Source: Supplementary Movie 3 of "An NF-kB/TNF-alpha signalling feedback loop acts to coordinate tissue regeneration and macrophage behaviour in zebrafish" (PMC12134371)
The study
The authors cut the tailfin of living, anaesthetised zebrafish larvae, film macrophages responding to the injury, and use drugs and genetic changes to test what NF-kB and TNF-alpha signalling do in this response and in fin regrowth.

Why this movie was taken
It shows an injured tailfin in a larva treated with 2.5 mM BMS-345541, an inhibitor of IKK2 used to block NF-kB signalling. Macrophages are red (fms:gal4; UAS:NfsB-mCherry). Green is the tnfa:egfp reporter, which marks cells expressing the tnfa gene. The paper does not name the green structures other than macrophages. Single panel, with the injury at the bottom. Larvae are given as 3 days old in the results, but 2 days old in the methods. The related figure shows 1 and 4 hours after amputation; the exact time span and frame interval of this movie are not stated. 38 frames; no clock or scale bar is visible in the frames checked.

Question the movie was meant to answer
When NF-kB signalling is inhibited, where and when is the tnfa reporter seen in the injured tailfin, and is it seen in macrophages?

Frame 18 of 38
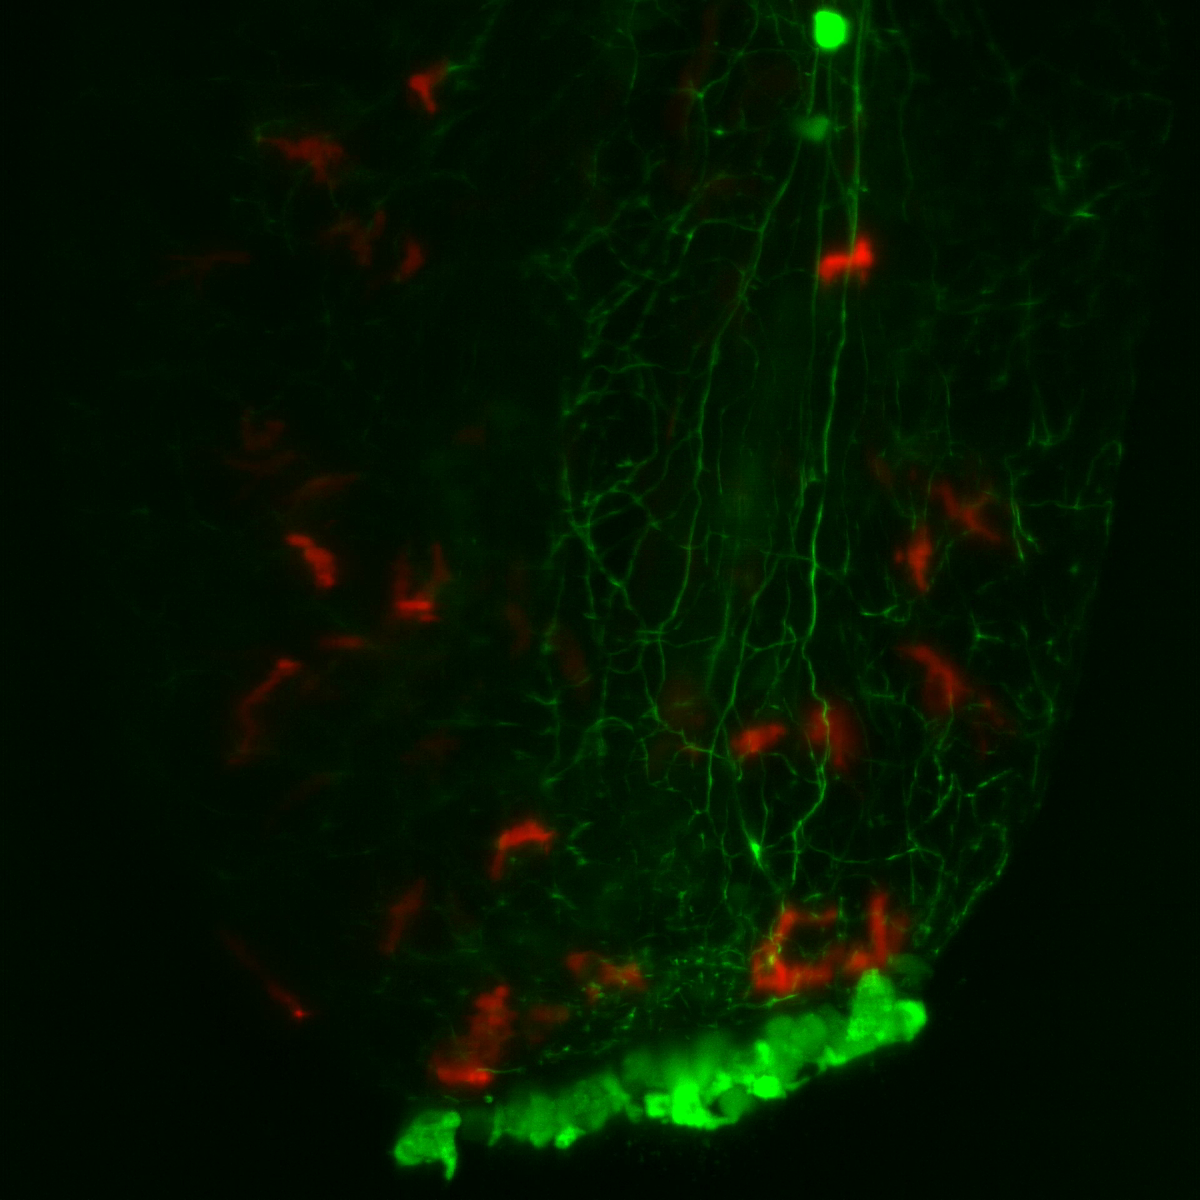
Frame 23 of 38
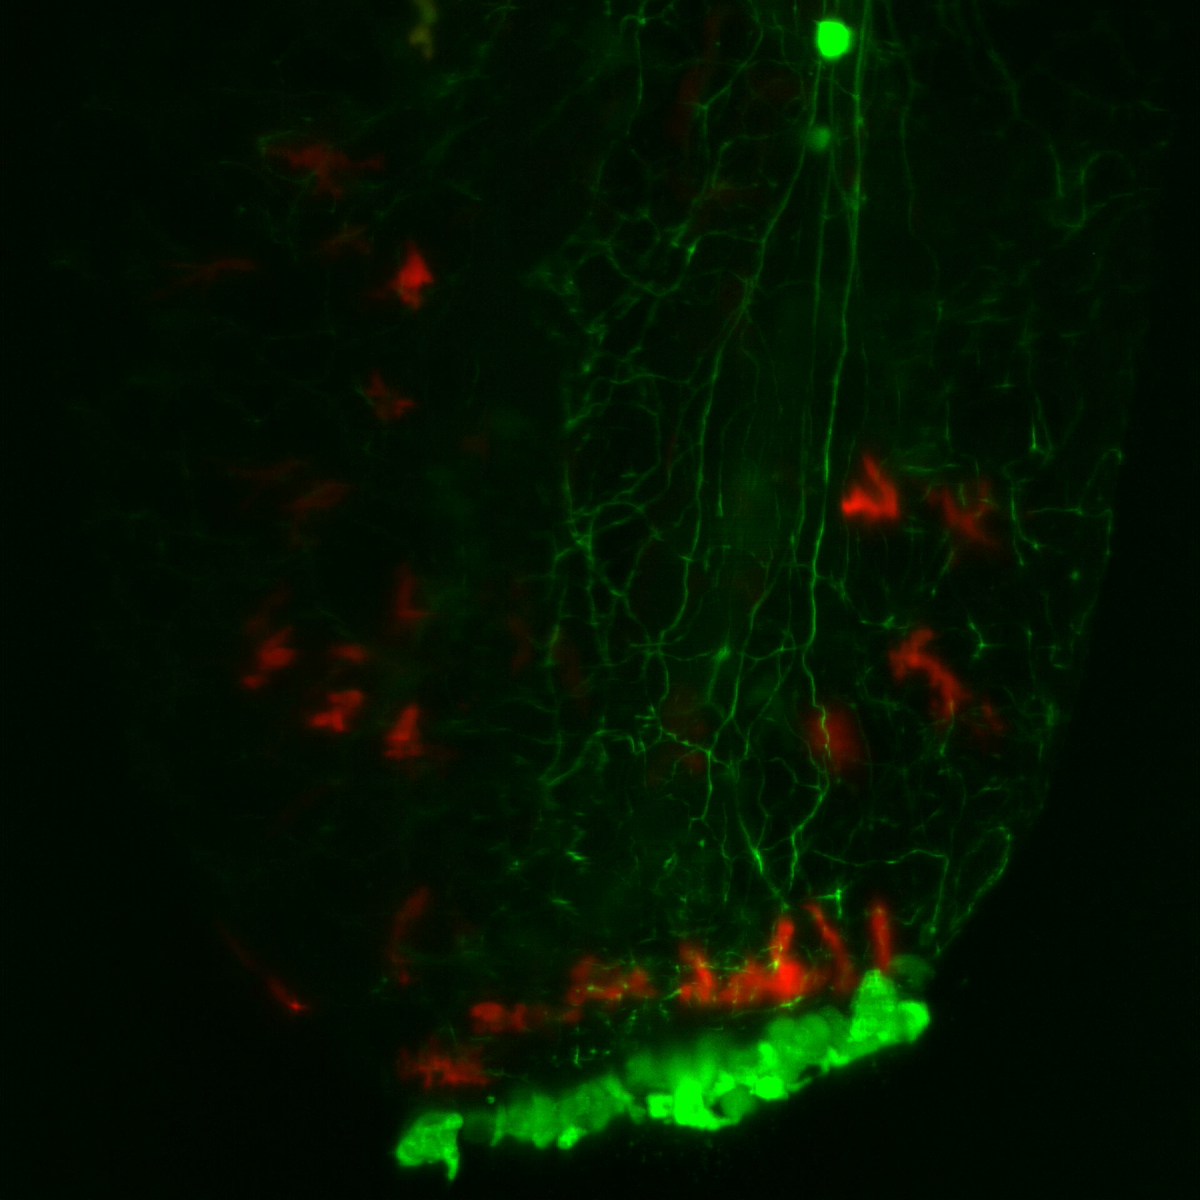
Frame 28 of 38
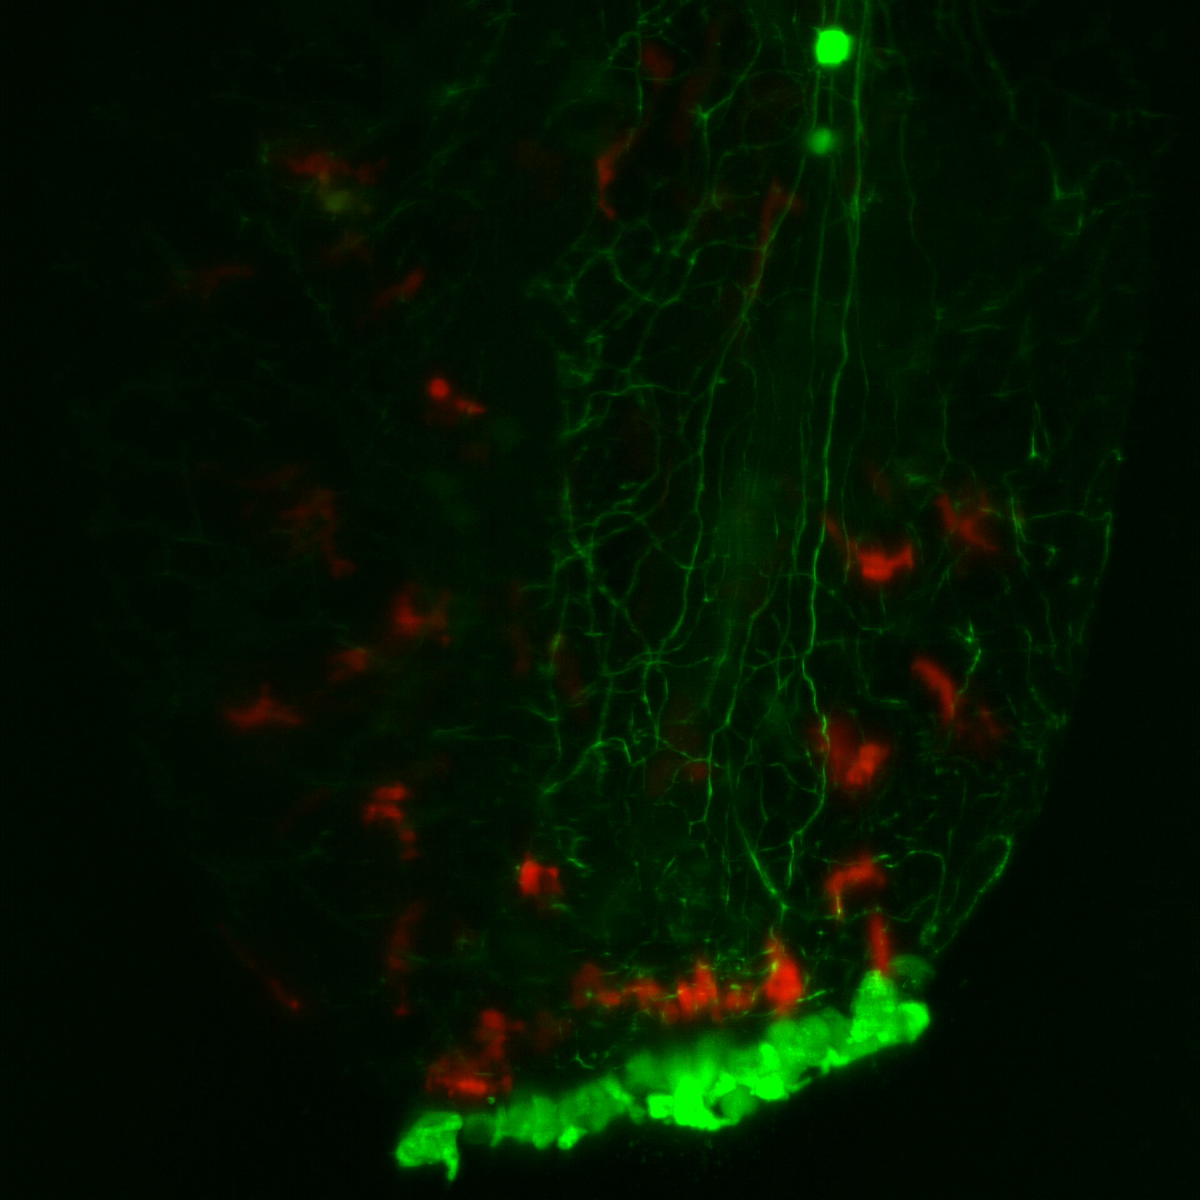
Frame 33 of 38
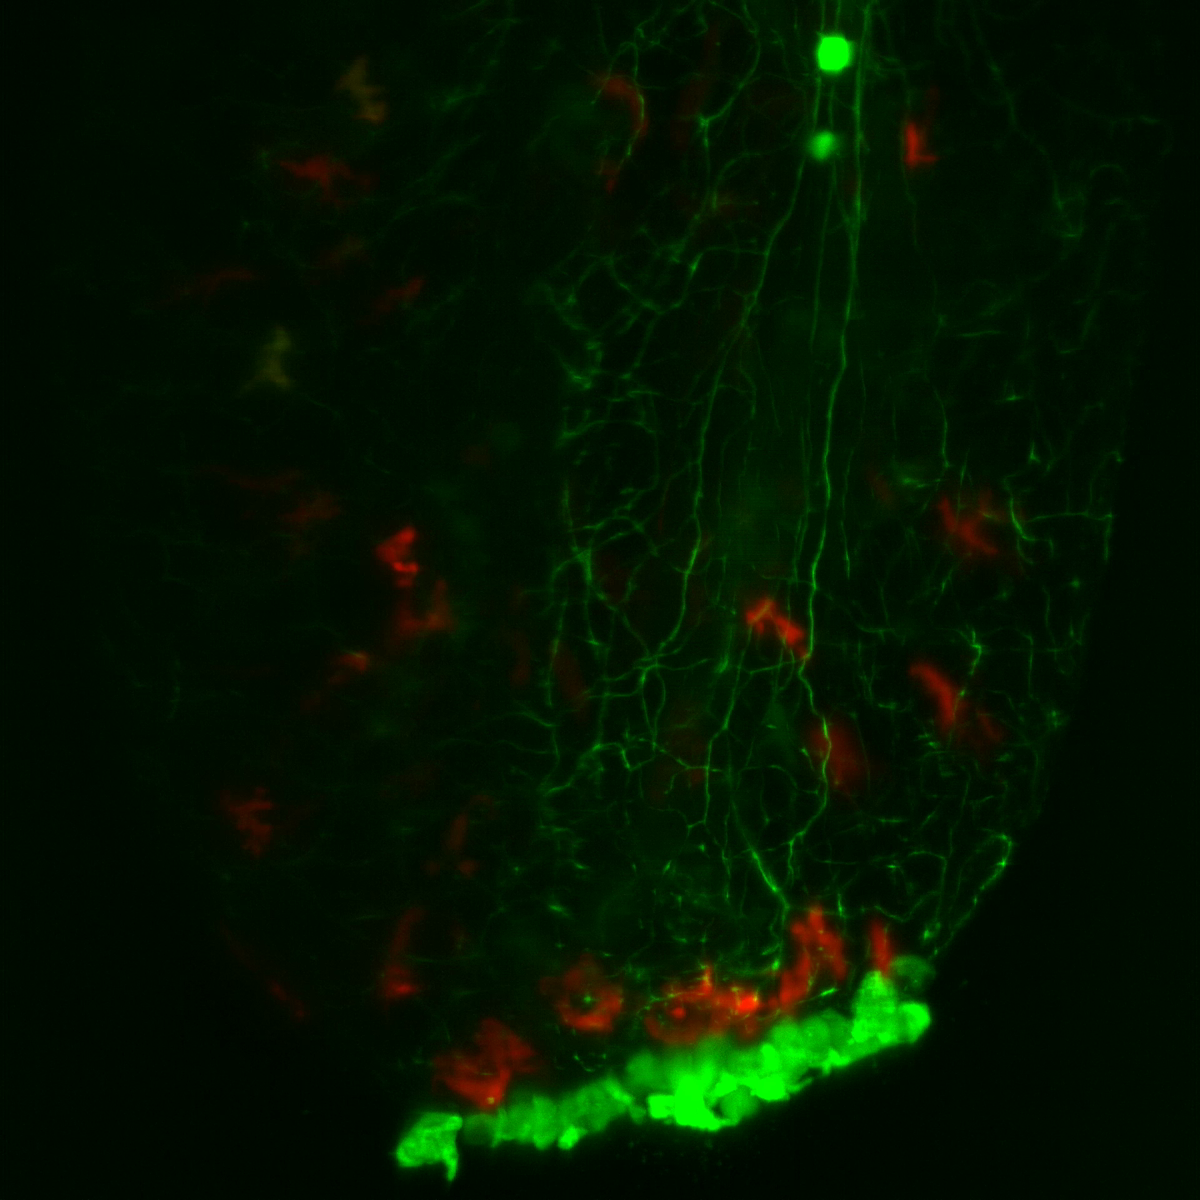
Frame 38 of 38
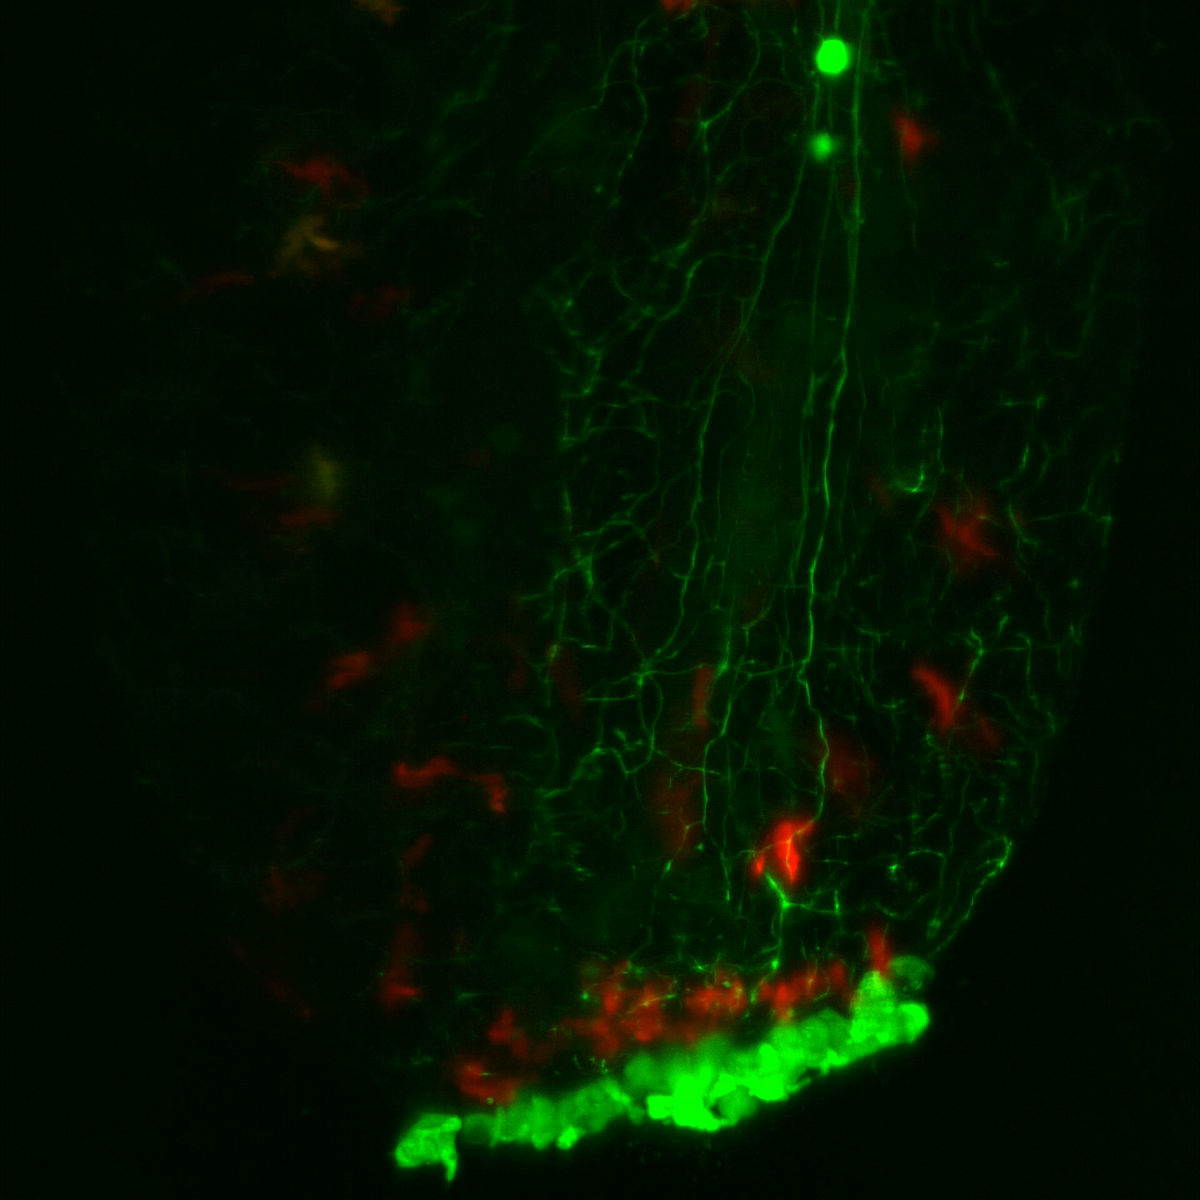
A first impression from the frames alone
Motile cells carrying weak mCherry and a cell-filling reporter crawl far from the wound, while strongly mCherry-positive cells at the cut stay reporter-negative. Frames show faint dual-signal cells entering proximally from about frame 23. They change shape, crawl distally and pass reporter-negative macrophages; a second follows and a third enters at the end. This reverses the expected pattern of tnfa being switched on nearest the damage. Established: fms (csf1ra) is expressed in the xanthophore lineage as well as in macrophages, xanthophores autofluoresce, and UAS lines can be silenced unevenly from cell to cell. Inference: these could be macrophages that switched on tnfa before the drug acted or elsewhere, macrophages that escape the inhibitor, or a separate motile autofluorescent cell. Their consistently weak mCherry suggests a distinct class rather than ordinary wound macrophages that have been activated.

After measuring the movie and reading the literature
Reporter-positive crawling cells seen far from the wound
In one drug-treated fish larva, two dim-red crawling cells (a third just enters at the end) also glow for an inflammation gene far from the cut, while red macrophages gathered at the cut show no detectable glow; a partly similar cell appears in a larva filmed without the drug.

Two tests would decide what these cells are, and neither exists in this paper's movies: a sibling without the reporter and a second macrophage marker. What follows is therefore firm on what is seen and tentative on identity.

In one inhibitor-treated larva, two crawling cells enter the proximal fin from frames 23 and 30; a third touches the edge at frame 38. Both channels fill the cells, which change shape and move toward the cut. They are 2 of 45 longer tracks with clear extra green; none of the 10 tracks reaching the wound has any, and most red detections in the proximal fin lack it too. Artificial green as strong as the cells' (+15) was recovered in 98% of wound detections, but a five-unit signal would be missed, and cells lying on the bright edge band could not be tested. Leakage between channels is excluded.

I favour macrophages that switched on tnfa before entering the field (about 60%). The two cells differ in red/green, about 1.0 and 1.9, and crawl like their neighbours. But two cells are few, and an autofluorescent cell with some mCherry would fit as well as the ratio allows.

Two parts of the first reading weaken. Reporter-negative moving cells can be as dim in red, so weak red is no separate class. And the drug is not needed for high-green crawling cells: Movie 2, without it, has one far from the cut in its first frame. That cell is not weak in red, so the match is partial, and there wound cells also turn green. Movie 4 gives no clear equivalent; three other movies could not test it.

Already positive macrophages arriving at the wound were reported in untreated larvae (PMC4521581). Only the arrangement in this one larva is left as new.

The source paper counts 93-97% of injury macrophages as positive with this drug, and Fig 3E' shows faint diffuse green in them. It cites this movie in support, yet I detect no reporter in the wound cells that could be measured. A different animal, time or display gain could explain that; Fig 3 lacks the movie's bright edge band. I do not claim the figure is wrong. Bay11-7082 work implicating NF-kB in macrophage activation agrees with the movie rather than the count (PMC8032883).

Verdict: a real observation in two cells, probably known behaviour. Two macrophage sources with different NF-kB needs remain possible but unlikely (8%).

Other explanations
1) Motile autofluorescent cell, possibly with some fms-driven mCherry, about 25%. For: signal in both channels, steady ratio within each cell, weak red; autofluorescent pigments are marked in the fin by PMC4521581. Against: differing ratios (not decisive once mCherry is allowed), macrophage-like crawling. Needs a reporter-free sibling: not available. 2) Neutrophil or other leukocyte expressing tnfa:egfp with leaky or engulfed red, about 10%. For: crawling, weak red. Against: no faster than the red cells, red diffuse. Needs a neutrophil marker: not available. 3) Macrophages escaping the inhibitor or activated before it, as a drug-specific effect, about 5%. For: enter from outside the field. Against: high-green motile cells without drug; one drugged larva cannot show a drug effect. 4) Bleed-through, saturation, fibre overlap: rejected for A and B.

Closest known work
PMC4521581 (opened), nearest: untreated larvae; macrophages start tnfa from 3 hours after amputation, and already positive ones arrive at the wound from 5 hours. Same: reporter on before arrival. Differs: no inhibitor, membrane EGFP, wound macrophages also become positive. Left as new: only the arrangement in one drugged larva, two positive cells proximally and none detected in 10 wound-reaching tracks. PMC8032883 (opened): Bay11-7082; NF-kB concluded to act in macrophage activation at the injury, not recruitment. Same: recruited cells without detectable reporter. Differs: other drug; no proximal positive cells in passages read. PMC6413720 (opened): peripheral versus haematopoietic macrophages; tnfa by tissue qPCR in passages read. PMC12134371 is the source.

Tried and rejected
Bleed-through either way: rejected. Poor sensitivity at the wound: rejected for signals as strong as A/B, not for about 5 units or less, nor on the bright edge band. Distinct weak-red class: not supported; reporter-negative cells can be as dim, and Movie 2's cell is not dim. Drug needed: not supported. Reversed spatial pattern as a rule: not supported; in Movie 2 the high-green fraction ends higher distally, 0.50 of 10 detections against 0.26 of 23 in its last frame, with possible crosstalk. Automatic tracking of Movie 2's cell beyond frame 10: failed, discarded. Switching on in view: not seen for A or B; not tracked in Movie 2. Searches gave no direct match.

